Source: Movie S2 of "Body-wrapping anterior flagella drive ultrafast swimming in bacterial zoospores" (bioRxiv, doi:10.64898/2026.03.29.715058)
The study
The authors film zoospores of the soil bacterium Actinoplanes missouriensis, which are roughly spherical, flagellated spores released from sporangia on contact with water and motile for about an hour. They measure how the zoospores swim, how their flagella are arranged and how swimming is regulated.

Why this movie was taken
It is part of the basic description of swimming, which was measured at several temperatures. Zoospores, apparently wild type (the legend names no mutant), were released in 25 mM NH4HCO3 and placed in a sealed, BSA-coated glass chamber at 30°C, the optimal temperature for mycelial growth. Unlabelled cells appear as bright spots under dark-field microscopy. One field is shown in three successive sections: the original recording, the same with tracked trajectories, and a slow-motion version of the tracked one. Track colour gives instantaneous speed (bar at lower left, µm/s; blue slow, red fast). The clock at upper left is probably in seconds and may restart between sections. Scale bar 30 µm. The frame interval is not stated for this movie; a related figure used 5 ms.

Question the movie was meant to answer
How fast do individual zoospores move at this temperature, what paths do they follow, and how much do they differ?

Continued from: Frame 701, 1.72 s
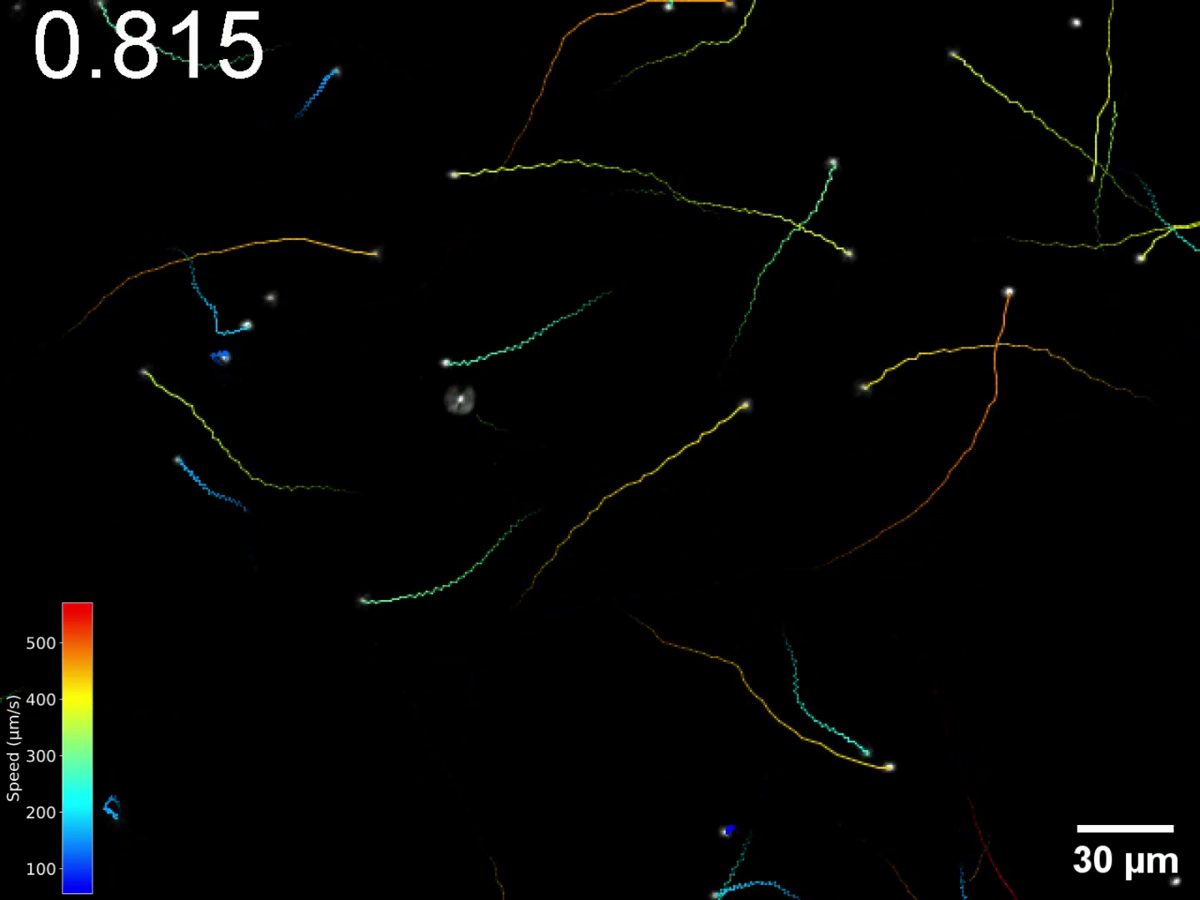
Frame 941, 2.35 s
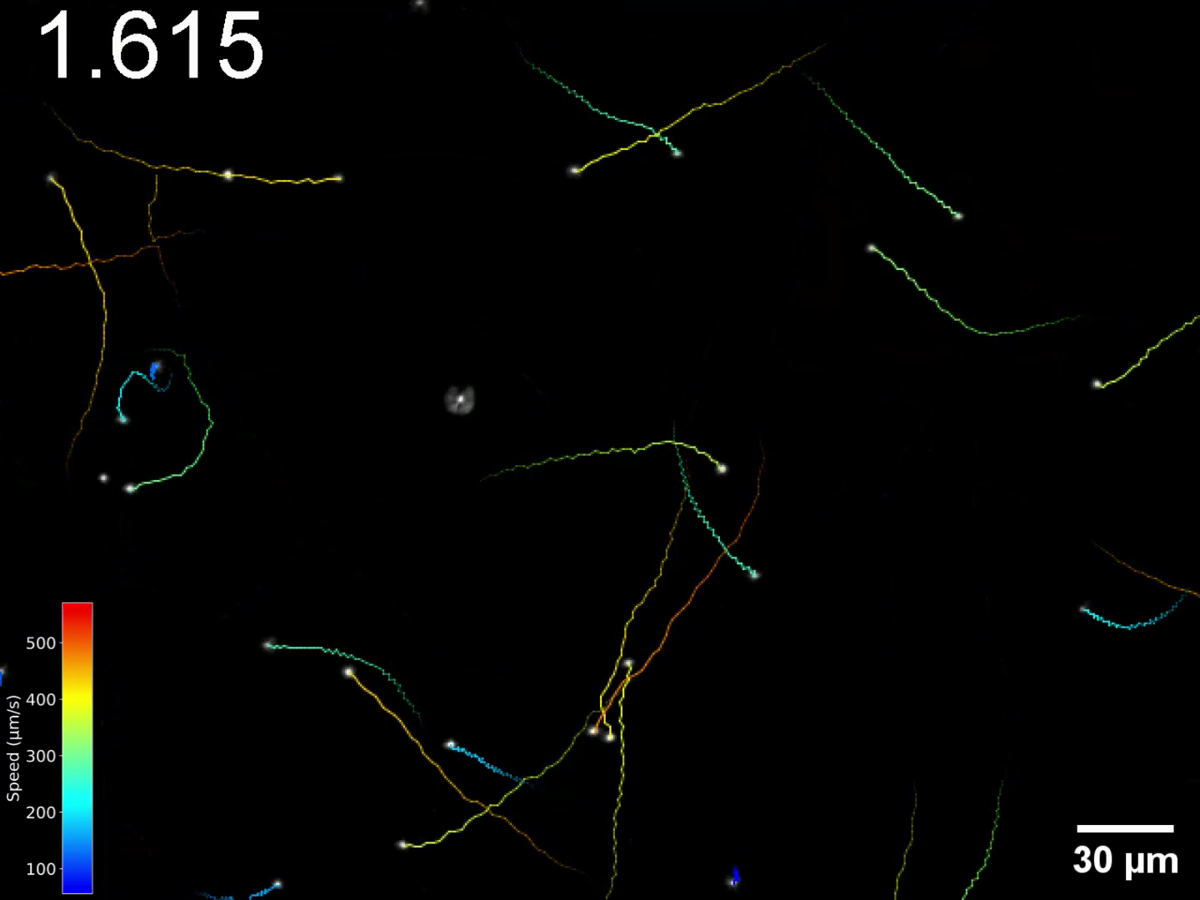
The zoospores keep their individual speeds for another 0.8 s by the clock. One fast cell crossed roughly 230 µm in about 0.54 s, holding around 400-450 µm/s through gentle bends, so its motors deliver nearly constant power while the thrust direction drifts.

Slower cells steer more. One at about 250 µm/s swept through most of a clockwise loop some 40 µm across. Such sustained turning in one sense suggests lasting thrust asymmetry or drag from nearby glass rather than random reorientation. Another, coloured near 160 µm/s, gained only about 85 µm/s net, with the rest spent in its zigzag.

Attachment now looks less likely for the lingering cells I described. One that had circled within several micrometres straightened and left at roughly 125 µm/s, and another crept about 15 µm in one direction, too far for Brownian motion. Both are probably free but poorly propelled, though slow drift could explain the creeping cell.

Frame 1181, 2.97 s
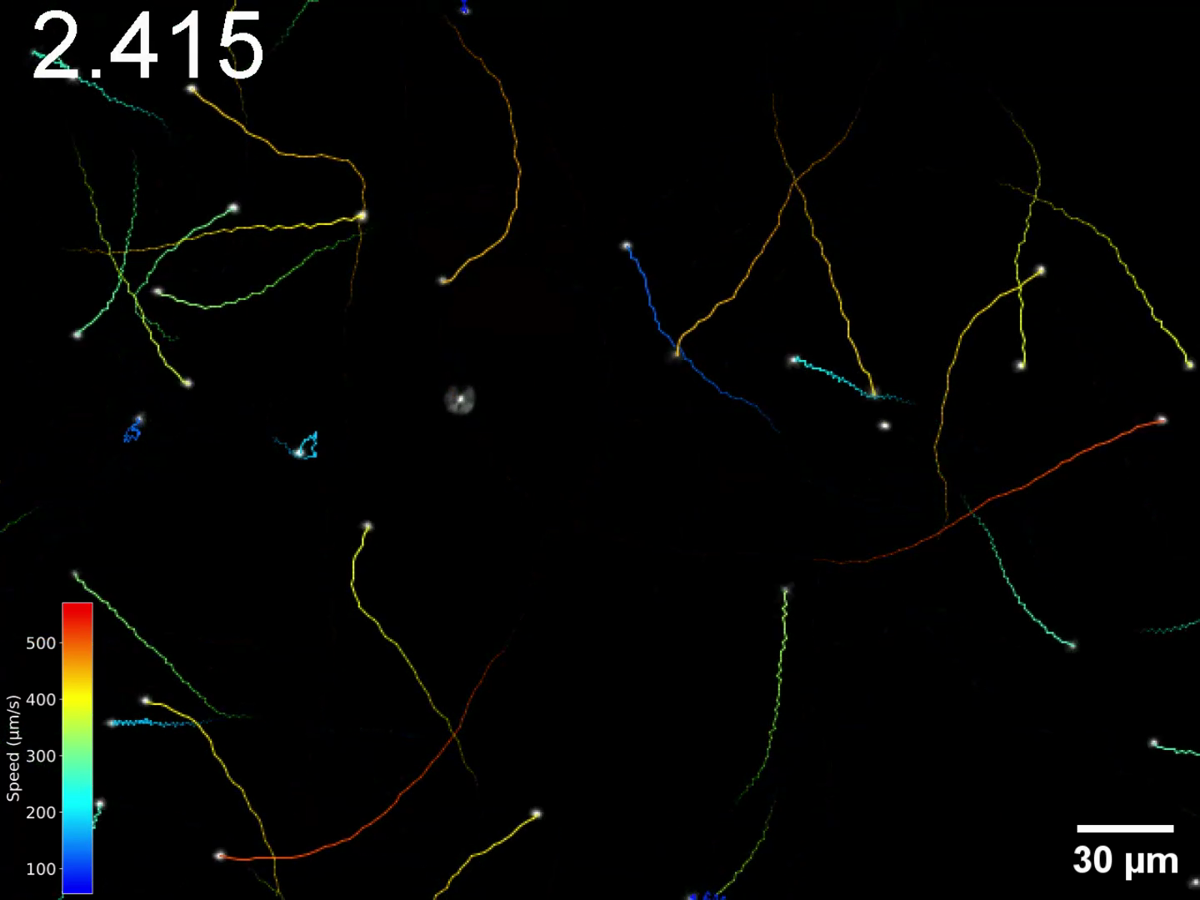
The zoospores hold both their speeds and their steering habits for another 0.8 s by the clock. Two of the fastest travelled roughly 370 and 315 µm at about 500 µm/s along smooth, slowly bending paths; one passed over or under the fixed particle without slowing. Another held about 400-460 µm/s through a sharp turn, so reorienting costs little thrust.

A slow cell instead alternated runs of some 20-25 µm with tight loops only a few micrometres wide. Its thrust probably becomes misaligned intermittently, perhaps from fewer or poorly coordinated flagella. The creeping cell netted about 15 µm, but unevenly and with a short reversal, which argues against uniform drift and for feeble propulsion or a loose tether.

The zoospore coloured near 100 µm/s moved at 320-340 µm/s for 0.4 s, again showing that one colour does not give a track's real speed throughout.

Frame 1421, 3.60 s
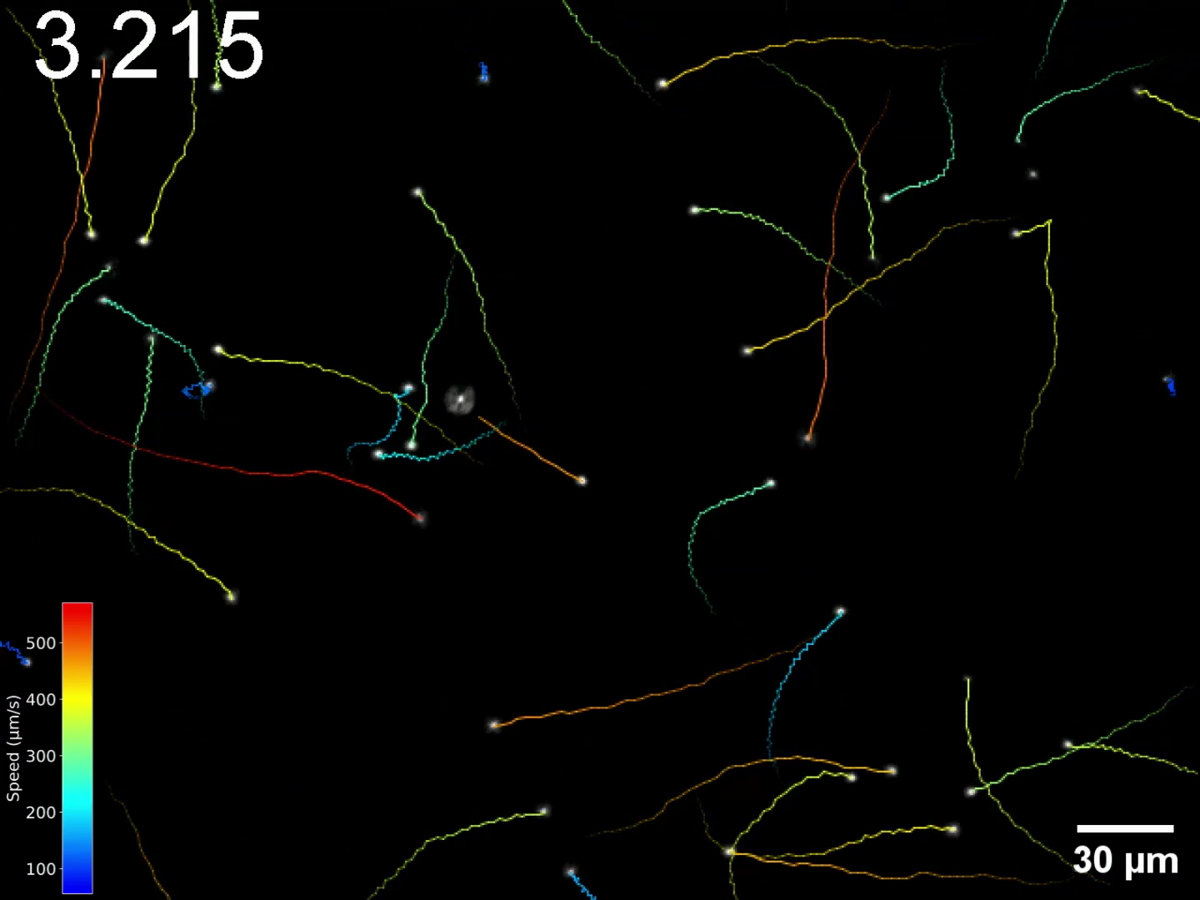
The weakest zoospores also prove to be swimming. Three creep at roughly 25-30 µm/s net, one toward the side of the field, one down it and one up it, so shared drift cannot carry them. The cell I thought might be loosely tethered gained another 24 µm through small loops, making a tether unlikely; its flagella probably turn but pull poorly together.

Feeble thrust is not the same as slow thrust: another cell held about 160 µm/s net for all 0.8 s, covering 130 µm with little variation. The looping cell lingered about 0.5 s, then ran some 30 µm, which again suggests intermittent misalignment.

The miscoloured fast cell now has an explanation: its track was apparently handed to a creeping cell it passed, while an untracked spot continued at over 300 µm/s. Colour therefore probably averages a whole track, and some sharp corners may be identity swaps rather than true turns.

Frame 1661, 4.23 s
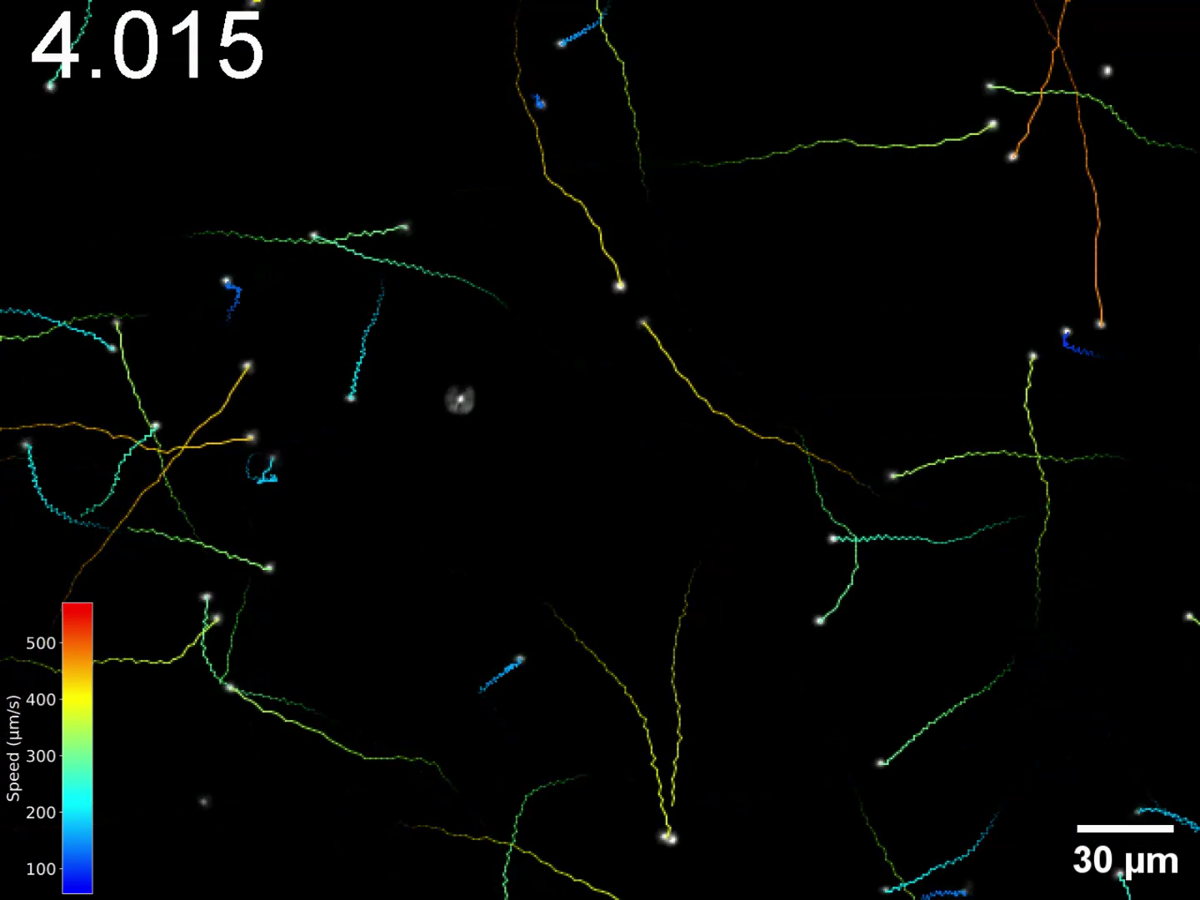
Neighbouring zoospores in the same water are propelled very differently, so the spread in speed probably lies within the cells, in their motors, flagellar arrangement or energy supply. One at about 410 µm/s crossed the recent path of a creeping cell, passing within about 15 µm of it in projection.

That creeping cell advanced unevenly: it stepped about 10 µm in 0.13 s twice, with little progress in between. Its flagella probably pull together only intermittently. It and another creeper netted about 45 µm/s, so my 25-30 µm/s was not a fixed limit, and lasting individual speeds describe faster cells better than the weakest.

Two moderately slow zoospores differ in steering. One zigzagged steadily at about 160 µm/s, while the other alternated runs of roughly 20-30 µm with hooks and tight loops, which again suggests intermittent misalignment of thrust. The fastest instead swept through about a right angle near 550 µm/s without evident slowing.

Two others, each near 360 µm/s, converged to within about 2 µm by the end, probably by chance.

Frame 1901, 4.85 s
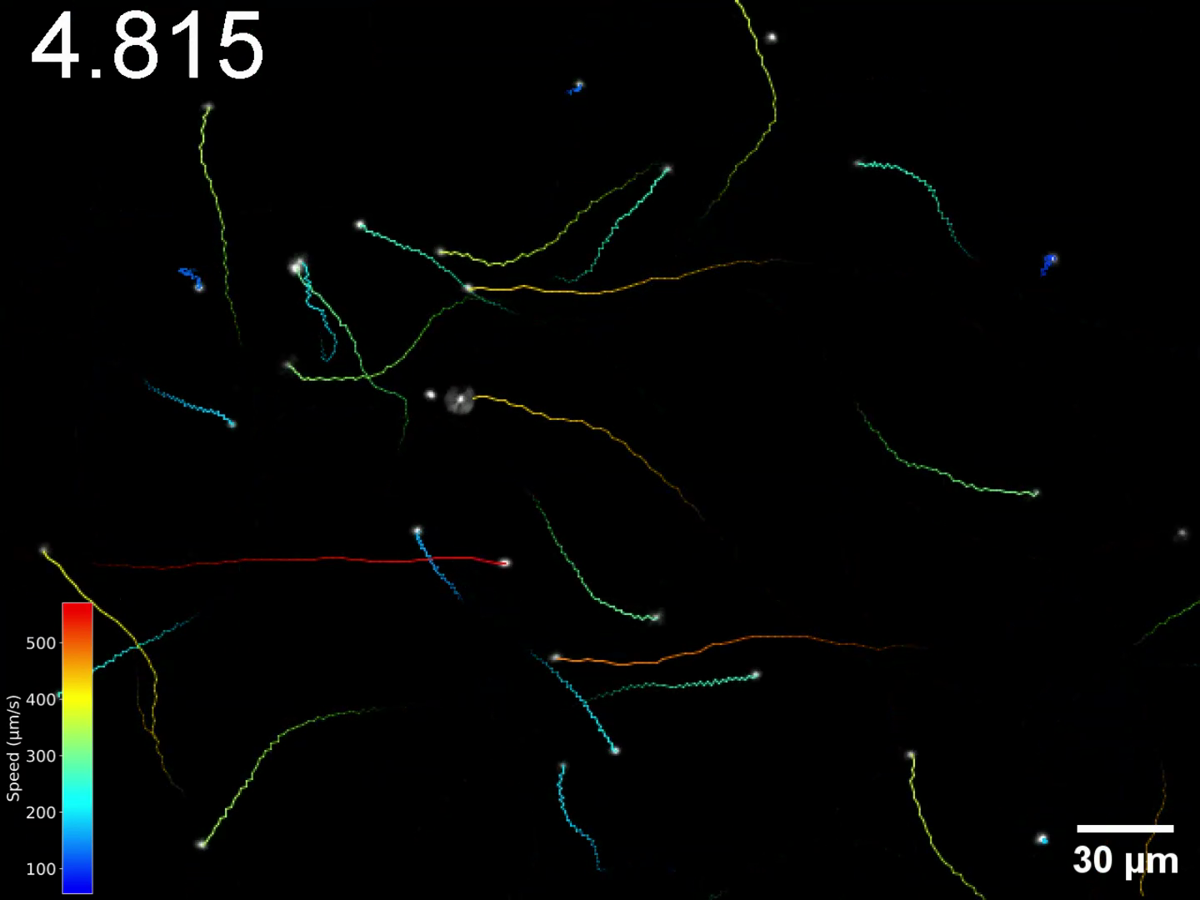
The zoospores are as fast and as unequal near the end of the recording as they were at its start, so nearly 5 s of swimming brings no visible fatigue or settling. One enters from the field's edge and crosses almost 150 µm on a nearly straight path at about 560 µm/s, with well-aligned thrust. Another holds about 480 µm/s through bends.

The steady zigzagger covers a nearly equal 22-24 µm in each 0.13 s, about 170 µm/s, so its body may wobble while its average thrust stays constant. Another slow cell stalls within about 10 µm for some 0.4 s, then leaves in roughly the opposite direction at over 100 µm/s, again suggesting intermittent misalignment. One creeper nets only about 10 µm, looping and reversing; another nets over 20 µm.

A zoospore near 400 µm/s apparently passes the fixed particle: its track stops there, but an untracked spot lies just beyond. The converged pair did not linger, supporting a chance encounter. Why individuals differ cannot be settled without seeing the flagella.

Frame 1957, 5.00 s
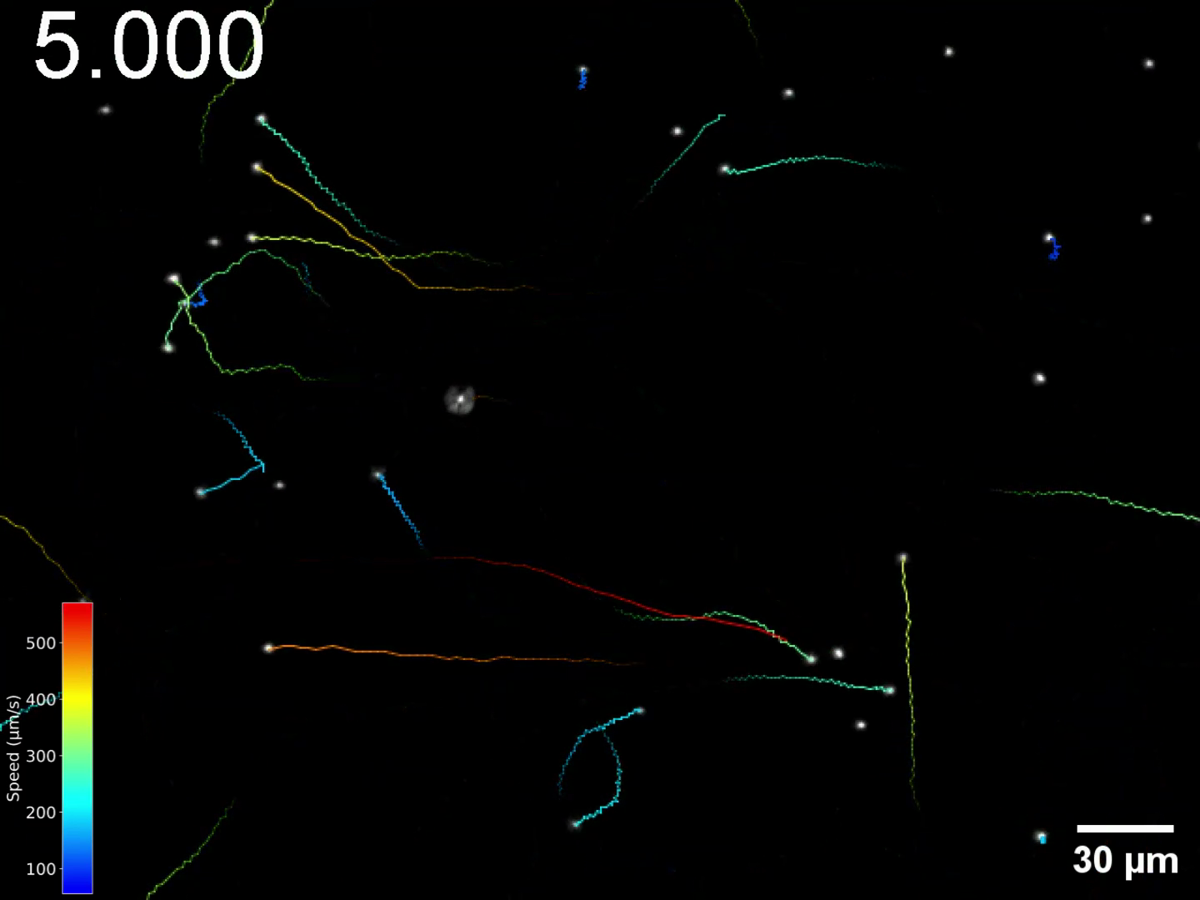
The zoospores swim past one another without losing speed, and these crossings show which sharp turns are real. The cell that had just passed the fixed particle kept going untracked at about 400 µm/s and met a slower cell. The slower cell's track then turns a sharp corner at 375-400 µm/s, while an untracked spot continues the old course at about 130 µm/s. That corner is therefore almost certainly an identity swap, as I suspected of some others.

Genuine reorientation also occurs: a cell near 420 µm/s bends by roughly 40° with no other spot beside it and no slowing, so its flagella probably redirect thrust without stopping. The fastest, near 580 µm/s, crosses a cell swimming at about 270 µm/s; its track ends, but a spot lies just where it should be. Two cells also sweep past a creeper and separate, so encounters cause no visible sticking. Swimming continues unabated to 5.000 on the clock.

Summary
*Actinoplanes missouriensis* zoospores disperse an otherwise fixed mycelium. Their flagellar motors, presumably powered by ion flow across the membrane, must run continuously because viscosity stops an undriven cell almost at once. The movie shows about 5 s of swimming three times: untracked (0.03-0.41 s by the labels), tracked (0.56-0.93 s) and slowed tenfold (1.08-5.00 s, clock 0.000-5.000). The zoospores are already free and swimming at the start. Most move at roughly 250-500 µm/s, the fastest near 550-580 µm/s, a slower group at 100-200 µm/s, and a few creep at about 25-45 µm/s net. Individuals hold their own speed: in tracks longer than 0.4 s, speed in the first half predicts the second half almost perfectly (correlation 0.98), while paths run straight, bend, loop or zigzag (1.72-4.85 s). Cells cross without visible sticking (5.00 s), and the population does not slow or settle. The one fixed central particle may be a stuck cell or debris. Flagella are never resolved here, so explanations from thrust or motor behaviour are inferred; the authors' flagellar-label movie (Movie S3) places them on the front of the cell.

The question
At 30°C most zoospores swim at about 250-500 µm/s, roughly ten times typical *E. coli* speed. Their paths are mostly smooth and gently curved, with some U-turns, loops and zigzags. Individuals differ more than tenfold in net speed, and these differences usually persist. The movie answers speed and path clearly for the tracked cells (0.56, 0.93, 1.72-3.60 s), and variation only partly. Motion in depth is not measured, some cells are untracked, each trail carries one colour that does not follow moment-to-moment speed, and identity swaps create false corners and miscoloured speeds (3.60, 5.00 s). It cannot explain why cells differ, or show the effect of temperature, without flagellar imaging and the other temperatures.

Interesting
1. Zoospores probably wobble as they swim, and wobble faster the faster they go. The apparent sideways rhythm is fastest, near 80-100 per second, in cells at about 250 µm/s, then falls to about 40 per second near 450-500 µm/s (1.72-5.00 s). One picture every 5 ms cannot show rhythms above 100 per second, so the smooth tracks of fast cells may hide quicker wobble rather than show better-aligned thrust. I am confident of the pattern, moderately of this reading. Imaging at 1 ms or faster would test it.

2. Creeping and looping zoospores advance intermittently beside fast neighbours (3.60-4.23 s). Their flagella may be few, poorly coordinated, or still starting or stopping. Intermittency seems fairly sure for the few cells followed, its cause speculative. One could count flagella and measure membrane potential in the same cells, and follow them through the motile hour.

3. Fast zoospores steer without visible slowing: gradually through roughly a right angle at about 550 µm/s (1.72, 4.23 s) and abruptly by about 40° with no neighbour beside the cell (5.00 s). Turns above 70° within some 40 ms are scarce, about one per 8 s of tracked swimming, and some may be identity swaps. Pauses shorter than the camera interval would be missed; magnetotactic cocci reorient in under 5 ms [PMC7010408]. The legend of the authors' Movie S8 reports that mutants lacking chemotaxis genes lose most abrupt turns, so motor control probably causes the sharp ones. Faster three-dimensional tracking with labelled flagella would show how.

